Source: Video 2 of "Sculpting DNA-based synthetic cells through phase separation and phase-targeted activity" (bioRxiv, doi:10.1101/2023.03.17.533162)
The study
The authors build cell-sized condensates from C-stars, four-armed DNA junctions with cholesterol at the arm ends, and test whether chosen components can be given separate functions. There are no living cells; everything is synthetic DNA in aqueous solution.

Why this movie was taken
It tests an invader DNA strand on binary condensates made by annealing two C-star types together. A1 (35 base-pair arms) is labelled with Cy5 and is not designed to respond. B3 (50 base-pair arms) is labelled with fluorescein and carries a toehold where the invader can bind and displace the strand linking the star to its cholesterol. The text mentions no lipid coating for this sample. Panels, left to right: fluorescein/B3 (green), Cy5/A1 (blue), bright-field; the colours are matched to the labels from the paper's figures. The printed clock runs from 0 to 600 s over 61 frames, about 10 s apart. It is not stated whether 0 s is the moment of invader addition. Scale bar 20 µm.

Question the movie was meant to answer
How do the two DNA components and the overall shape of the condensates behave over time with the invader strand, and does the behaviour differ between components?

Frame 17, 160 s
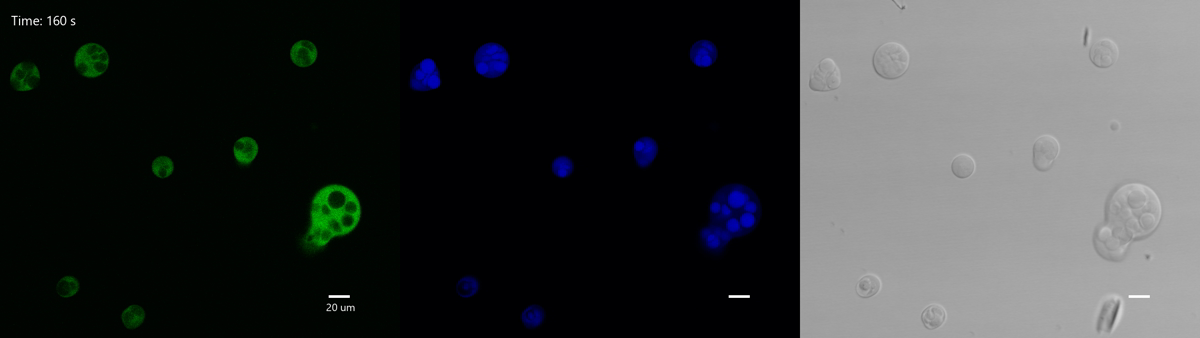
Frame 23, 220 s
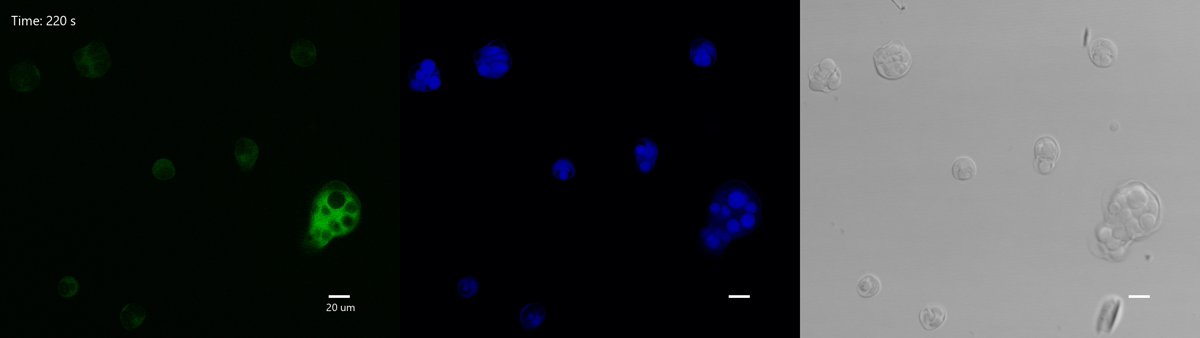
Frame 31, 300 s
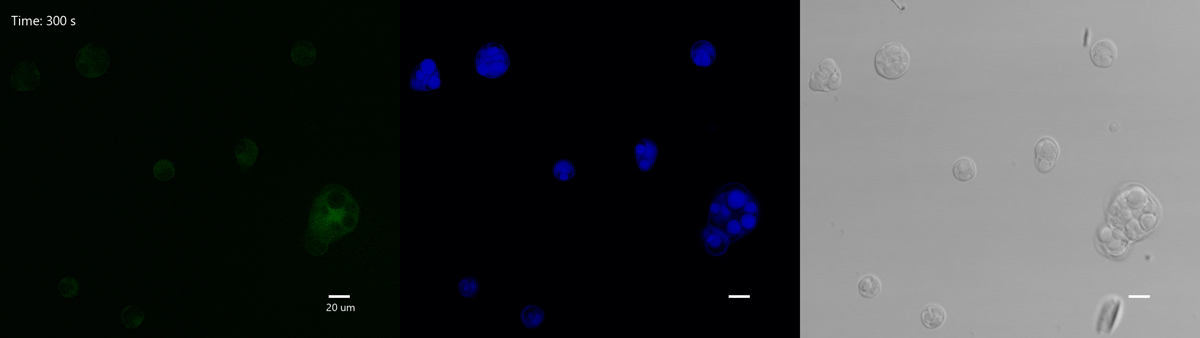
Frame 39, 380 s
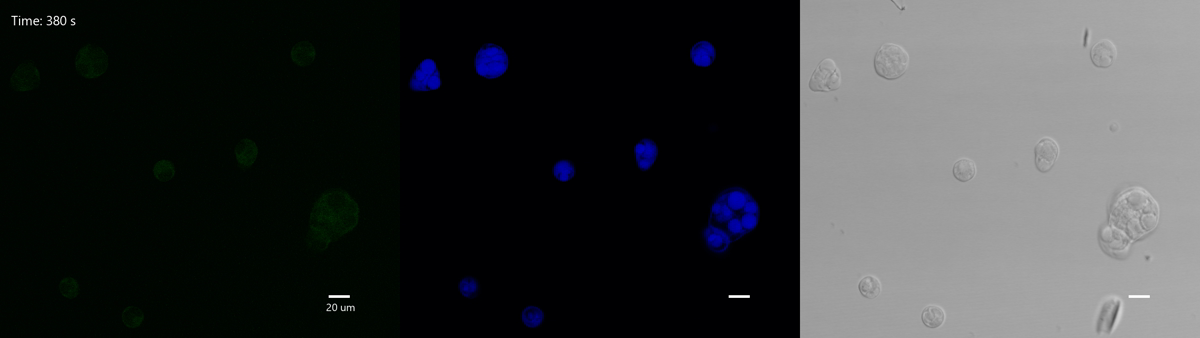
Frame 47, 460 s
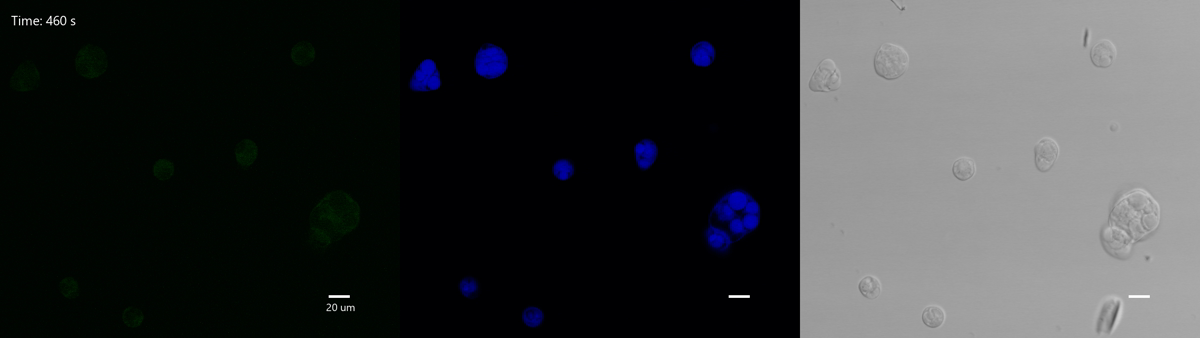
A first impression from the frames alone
The network swells before its B3 escapes, then shrinks below its starting size. The cap of the largest condensate bulges from about 200 s while its core is still bright. Swelling peaks near 240 s, before the fluorescein halo in solution peaks near 300 s, and the outline then shrinks below its initial area. The small condensates also swell as their B3 signal collapses. Size therefore changes in both directions from one trigger. Inference: partly cut, charged B3 stays trapped long enough to draw in water and counterions, then escapes and lets the elastic A1 skin retract. If so, the condensate briefly acts as a chemically triggered osmotic actuator.

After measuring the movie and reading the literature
Dissolving DNA droplets briefly blister, then shrink
When one of two DNA ingredients was dissolved out of synthetic DNA droplets in one movie, all eight droplets briefly widened, in at least four of them because a thin skin of the other ingredient bulged outwards, and then most ended smaller than they began.

The mechanism first: whether osmotic pressure drives this cannot be decided here. There is one movie, no salt or dose series and no 3D volume, and the only other uncoated etching in print, the single condensate of Fig. 1f, shows a skin but no visible overshoot.

What is seen is firm for this movie. In the confocal A1 channel 8 of 8 condensates gain cross-section as B3 is etched: 4-22% for seven and 47% (32-53% by threshold) for one, against baseline scatter below 1% in seven and 2.5% in one. Peaks fall at 150-240 s. By 600 s 7 of 8 are 2-16% below their start and one is level; the DIC outline is below start in 8 of 8. Debris stays in focus and drift is sub-pixel meanwhile. Against this, the coarser DIC outline shows clear widening in only 4 of 8. In two of the other four it missed skins that the images show; the middle condensate, up 4-6% in Cy5 only, is the weakest case.

The network does not swell as a whole. In 4 of 4 condensates measured along a ray, a thin Cy5-positive skin lifts about 4-6 um and returns, half-retracting in 60-140 s. It forms rounded blisters, like blebs on a cell. Nor does swelling precede B3 loss locally. The largest condensate keeps 57% of its B3 at peak, but that is unetched core. On the four clear rays B3 beneath the surface was 0.37-0.65 of baseline at onset and 0.14-0.25 at peak. A fifth ray, contaminated by a bright core, gave 1.27.

The likeliest reading is that A1 left in the B3 phase forms a film, freed B3 collects under it, water follows, and the film deflates as B3 leaks out. The blister is greener than the bath, which fits, though out-of-focus light contributes. Gel swelling of half-cut B3 and elastic release of the A1 mesh remain open.

The paper covers much of this: a residual A1 mesh collapsing on the cores (Fig. S1; text), 'bubble', osmotic build-up and release in lipid-coated condensates, and the same cause for lipid-less transcription swelling. Saleh et al. (PMC10275875) showed trapped fragments inflating vacuoles and swelling DNA droplets. What is left as new is narrow: uncoated condensates overshooting their starting outline during strand-displacement etching, under a skin of their own residual DNA. 'Osmotic actuator' goes beyond the evidence.

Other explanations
1. Partly cut B3 gel itself swells before dissolving (about 17%). For: B3 is still 0.37-0.65 at onset, and one ray gave 1.27 at onset. Against: a sharp thin rim encloses dim lumen and the bright intact region keeps its outline.
2. Mechanical release: an A1 mesh under stress springs outwards when B3 links are cut (about 11%). For: the paper explains later core shrinkage by relaxation. Against: rounded local bulges that reverse suggest inflation. Not separable without a salt or osmolyte test.
3. Flattening, rolling or focus change (about 4%). Against: same excursion in confocal and DIC, onset differs between condensates, debris stays in focus. Not excluded without z data.
4. Threshold or brightness artefact (about 2%). For: in the middle condensate a 4-6% gain appears in Cy5 only. Against: separate skins in kymographs elsewhere. Late Cy5 area loss may include bleaching, but DIC also shrinks.
5. Invader flow (about 1%). Against: blisters point different ways on one body.

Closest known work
Nearest, opened: the source preprint. Same: osmotic expansion then release during etching of lipid-coated condensates, and swelling of a lipid-less mesh by transcript. Left as new: a transient overshoot in uncoated condensates during strand-displacement etching, with the skin being residual A1 DNA.
PMC10275875, Saleh et al. 2023 (opened): restriction fragments trapped in DNA nanostar droplets inflate internal vacuoles, swell the droplet and pop; osmotic model. Differs: enzyme, single phase, vacuoles growing over 5-45 min, popping rather than retraction of an uncut second component.
PMC11583213 (opened): selective removal of core or shell substrates; no blistering in the passages returned.
PMC6318656, PMC10907372, PMC11289419: abstracts only; strand-triggered hydrogel swelling, DNA or RNA condensate control.
Other searches gave nothing closer.

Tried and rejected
DIC gradient outline: missed faint skins, widening in only 4 of 8; kept for final shrinkage and reported as a result against. The triangular DIC mask leaked to the panel edge. In the largest condensate the DIC mask sometimes joined a debris particle, so 1.065 is approximate. 'Big bottom' ray: local B3 1.27 at onset, opposite to the other four; set aside because a bright core and out-of-focus light enter the band, but stated. Its in-plane kymograph does show a rim rising inside the original outline. 'Big top' t90 was unusable (0 s). Uniform network swelling rejected as the description.

